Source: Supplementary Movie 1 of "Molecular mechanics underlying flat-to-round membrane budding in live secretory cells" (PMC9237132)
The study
The authors use super-resolution STED microscopy on live bovine adrenal chromaffin cells (secretory cells in primary culture) to follow the shape of the plasma membrane and the proteins near it. Cells are held by whole-cell voltage clamp and given one 1-s depolarisation (-80 to +10 mV), which triggers calcium entry, exocytosis and endocytosis.

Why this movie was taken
It shows membrane and filamentous actin together in one small region at the cell bottom. It is an XZ (vertical) section at a fixed Y position, with the cell interior upwards. Green: PH-mNeonGreen, which binds PtdIns(4,5)P2 and labels the plasma membrane. Red: Lifeact-mTFP1, which labels F-actin. Judging from the colours, the panels are membrane (top), F-actin (middle) and merge (bottom). Frame width is 1.7 µm. Playback is in real time; this scanning mode takes one image every 26–200 ms, but the exact interval and the time relative to the stimulus are not given for this clip. No drug treatment is stated.

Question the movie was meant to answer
What do the plasma membrane and F-actin each do over time in this region, and how are they positioned relative to each other?

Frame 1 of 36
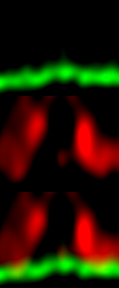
This is the base of a chromaffin cell, where the plasma membrane lies against the coverslip and a cortical F-actin network backs it from the cytoplasm. Depolarisation opens voltage-gated calcium channels, and the calcium makes dense-core granules fuse and release catecholamine; endocytosis then retrieves membrane. In other work on these cells, retrieval is mostly closure of Ω-shaped pits that already exist, and new pits form more slowly by inward bending of flat membrane [PMC10761761]. Cortical actin has been found to restrain granules [PMC5748413], but also to support fusion-pore expansion [PMC4047038] and membrane tension [PMC5013665]. Seeing PtdIns(4,5)P2-rich membrane and F-actin together in vertical section tests whether actin is placed to pull or push on membrane as it changes shape.

At this moment the membrane is a continuous, nearly flat sheet, with no open Ω-shaped pit. It rises gently at the centre, where PH signal is slightly stronger and a very faint wisp points into the cytoplasm, perhaps an incipient inward fold or tether, though one dim frame cannot settle that. F-actin is uneven: two dense bundles or patches stand on either side, reaching down to the membrane at their outer feet, and leave an actin-poor corridor between them. Within it, a small, weak Lifeact spot sits directly on the central rise, overlapping the wisp, so some filaments may already contact the membrane there.

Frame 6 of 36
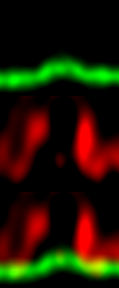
The membrane is beginning to bend inward in the actin-poor corridor: the gentle central rise has become a smoother, rounder dome, roughly 0.7 µm wide near its base and still only 100-150 nm high. The PH-labelled sheet stays continuous, with no neck or pit. The change is small and its outline fluctuates between frames, so this is at most an early, shallow fold. The faint wisp I noted earlier did not persist in place, which weakens the idea of a stable tether.

The small F-actin spot does persist at the centre. It brightens for two frames and then dims again, and it does not climb; instead the rising membrane comes to overlap it, so the spot now lies within the dome's crest. That position would suit filaments attached there and pulling inward, but contact alone does not show force. The flanking bundles keep their feet on the flat membrane beside the dome, perhaps anchoring it, while the left-hand network dims slightly, through either modest turnover or bleaching.

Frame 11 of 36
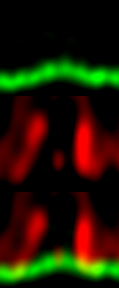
F-actin is now building up at the crest of the shallow dome, while the membrane itself makes no further inward progress. The central Lifeact spot dims slightly, then brightens and enlarges over the last three frames, and its upper end now projects just above the membrane on the cytoplasmic side. The lateral network outside the right bundle thins steadily over the same interval, so bleaching cannot explain the gain. Local polymerisation or filament recruitment is likely, though filaments drifting into this thin section would look similar.

The PH-labelled sheet stays continuous. The dome is briefly rounder, then relaxes into a broader, gently sloping rise of about the same height, with no neck or pit. Actin is therefore accumulating before any clear deepening, an order that would suit a pulling role but does not yet show one. Faint PH wisps recur above the crest, too dim and changeable to call a tubule. The dense flanking bundles persist, still touching the membrane beside the rise.

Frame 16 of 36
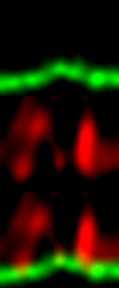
The central F-actin spot is becoming linked to the surrounding cortex on both sides, while the membrane sharpens from a broad rise into a small peak. A faint Lifeact strand appears above the spot and slants up toward the left bundle, and a second faint bridge fills in between the spot and the right bundle; both are strongest in the latest frame. The spot itself barely brightens, so the change is new connection rather than continued accumulation. Filaments spanning membrane and cortex could transmit a pull, though filaments entering the section would look the same.

The membrane gains about 30 nm in height relative to its flanks, its slopes steepen and its underside becomes more concave. Its highest point first wanders to the right of the spot, leaving the actin on the dome's left slope, and nearly coincides with it only now. That match fits a point pull at the attachment, but one frame could be chance. The left bundle meanwhile separates into upper and lower patches, suggesting cortical remodelling, while the right bundle remains dense. The PH-labelled sheet still shows no neck or pit.

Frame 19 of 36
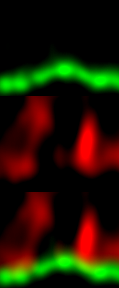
The central F-actin contact is weakening and changing sides, yet the membrane keeps its inward bend. The Lifeact spot fades over these frames to about half its earlier brightness, and the strand slanting to the left bundle is lost almost at once, so that link was transient and is poor evidence for a lasting pull. The bridge to the right bundle does not fade with it and is now slightly stronger, so the spot joins the cortex on that side only. The flanking bundles do not fade in parallel, which argues against simple bleaching; filaments probably disassembled at the spot or left the section.

The small peak rounds back into a smooth dome of similar height, about 170-180 nm, its crest roughly over the remnant. The bend therefore does not track the amount of actin detected at its tip; membrane stiffness, a coat, the remaining side link or unresolved filaments could hold it. PH signal concentrates just right of the crest in the last frame, suggesting local PtdIns(4,5)P2 enrichment or compact folding, though similar bright spots come and go along the sheet. The left bundle's foot spreads along the membrane, consistent with cortical remodelling. No pit or neck appears.

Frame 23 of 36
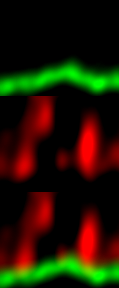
F-actin is reassembling at, or returning to, the bend while the membrane relaxes a little rather than being drawn deeper. The Lifeact remnant gradually recovers into a small, compact spot that still touches the cytoplasmic side of the membrane, so the loss I described was partial and reversible. It is also more firmly joined to the right bundle: the bridge between them brightens to its strongest so far and then eases slightly. Renewed polymerisation at a persistent attachment is likely, though filaments moving back into the section would look similar.

The fold shallows by about 30 nm and becomes lopsided: its crest shifts roughly 0.1 µm toward the right bundle and sharpens, leaving the spot on the left slope. A pull focused at the spot would be expected to raise the membrane there, and recovering actin would be expected to deepen it, so neither fits simple tip-pulling so far. The crest does shift under the bridge, so some pull from that side remains possible. The PH concentration near the crest spreads and fades, making stable PtdIns(4,5)P2 enrichment unlikely.

The left bundle loses its diffuse outer filaments and its foot narrows, while the right bundle stays dense, indicating selective cortical remodelling. No pit or neck appears.

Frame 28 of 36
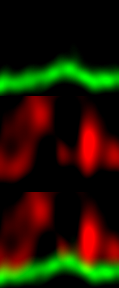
The F-actin spot now moves inward ahead of the membrane, which briefly sends a narrow PH-labelled protrusion into the cytoplasm beside it but does not yet hold that shape. The crest first moves back over the spot, then drifts right as the spot dims. The spot then climbs about 70 nm, so it sits on the cytoplasmic face of the membrane rather than within it. A thin spike rises from the crest, overlapping the spot's right edge, and fades to a wisp as the dome rounds again at about its earlier height. The crest's return weakens my argument from their offset against pulling, and the climb followed by a spike suits filaments drawing on attached membrane. The spike could be a short-lived membrane tether, but the PH signal is also unusually beaded at that moment, so noise may contribute.

After the spike appears, the spot enlarges and extends upward toward the left bundle, barely reaching it, while its bridge to the right bundle weakens but persists. This probably reflects renewed filament assembly, or filaments entering the section. The left bundle's foot spreads outward and its middle becomes sparse, while the right bundle stays dense, gains faint filaments above and regains some of the network outside it. Cortical remodelling therefore continues around a bend that still has no resolved pit or neck.

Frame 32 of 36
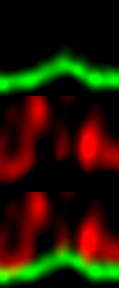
The membrane is now bending further inward while the actin at its tip lengthens into the cytoplasm, the clearest coordinated change so far. The dome rises into a steeper, tent-like peak on a base that stays about 0.8 µm wide, its underside lifting by roughly 50-80 nm over successive frames, so this looks more sustained than the earlier fluctuations.

The F-actin spot first rounds up and loses its leftward slant, then stretches nearly vertically above the crest, its lower end rising with the membrane. The crest stays within about 60 nm of it. Shared movement and a pointed profile suit filaments attached at the tip and pulling. Order does not settle it: the spot had already climbed before the membrane rose, as a pull would require, but the fold starts to deepen before the filament visibly lengthens, so actin could also be growing behind membrane bent by something else. Faint F-actin appears higher in the corridor, perhaps extending this link into the deeper cortex.

The left bundle's upper patch and foot rejoin into a continuous band. The right bundle stays dense beside the bend and joined to the spot, but its foot draws up by about 50 nm, so the possible scaffold for force is itself moving. No pit or neck is resolved.

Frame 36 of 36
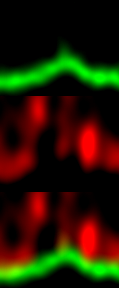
The membrane ends the movie as a pointed inward fold with a thin PH-labelled spike at its tip, directly along an F-actin strand that now runs from the crest into the deeper cytoplasm. The strand forms first: the spot at the crest and the faint filaments higher in the corridor join early in this interval, and the strand then strengthens and stays joined. The fold narrows and its underside rises by a further 30 nm or so, PH signal briefly concentrates at the crest, and only in the last frame does the spike appear, slightly left of the crest and overlapping the strand's lower end.

This order and alignment are the best support so far for filaments attached at the tip pulling membrane inward. The flanking bundles possibly brace the base, although the right one's foot has drawn up further from the membrane and it now overlaps mainly the cytoplasmic face. It remains correlation: the spike is seen in one frame and an earlier one collapsed. In other work, Λ-shaped folds can become Ω-shaped pits [PMC10761761], but no neck or scission is visible here.

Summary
In chromaffin cells, depolarisation-driven calcium entry triggers granule fusion, then membrane retrieval, partly through new inward folds and pits. Cortical F-actin can resist or assist these shape changes. Here, PtdIns(4,5)P2-rich membrane at the cell base changes from a gentle rise about 100 nm high into a pointed inward fold about 250 nm high beneath F-actin. The clip spans roughly 1-7 s if its 36 frames fall within the stated 26-200 ms range; stimulus timing is unknown.

A small F-actin spot already touches the rise in frame 1. A shallow dome forms by frame 6, and the spot strengthens by frame 11. By frame 16 the dome has sharpened and risen to about 170 nm, and the spot is linked to both neighbouring bundles. The left link is lost at once; the right one persists. The spot fades by frame 19 and recovers by frame 23, while the fold shallows by about 30 nm. The spot then moves about 70 nm inward, and a membrane spike appears and collapses, between frames 23 and 28. From frames 28 to 36 the fold rises and steepens as F-actin lengthens into a strand reaching the deeper cytoplasm. Flanking bundles persist throughout, though both remodel. No neck, closed pit or scission is visible.

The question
The movie answers this partly. The membrane bends inward from a nearly flat sheet to a Λ-like fold in two steps: about 70 nm by frame 15, partly lost around frames 22-26, then about 80 nm more after frame 28. F-actin occupies the fold's cytoplasmic tip throughout, and dense bundles contact membrane on both sides of its base. The tip F-actin fluctuates, moves inward just before the second step, then extends inward as the fold grows (frames 32 and 36), with the last spike aligned along it.

The positions are clear, and they fit filaments attached at the tip pulling inward. Causation is not shown: the dome appears before the strand, persists when actin fades (frame 19), shallows while actin recovers (frame 23), and one XZ plane cannot exclude filaments moving into view.

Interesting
First, the bend survives weakening of its tip actin (frame 19). A coat, membrane stiffness, unresolved filaments or the remaining bridge to the right bundle might hold it. I am moderately sure of the observation, unsure of the cause. Imaging clathrin or dynamin alongside, and acutely depolymerising actin after bending, would test this.

Second, the fold grows in an actin-poor corridor between two dense bundles. The left one splits and rejoins; the right one stays dense and joined to the tip spot, but its foot draws up by about 0.1 µm from the membrane. The bundles might brace the base or supply lateral pull, or the gap might simply permit bending. The layout is clear, its function a guess. Mapping many sites in 3D, and locally cutting or photo-inhibiting one bundle, could distinguish these.

Third, thin PH-labelled spikes arise near the tip, one collapsing before frame 28 and another present in frame 36. They could be tethers pulled where filaments attach. In another membrane recording from the same study, longer spikes come and go above a shallow fold that later deepens, so such spikes can be real structures. Confidence for these two is still low, since each is faint and brief. Faster imaging with a second membrane dye, with and without Arp2/3, formin or myosin II inhibition, would help.

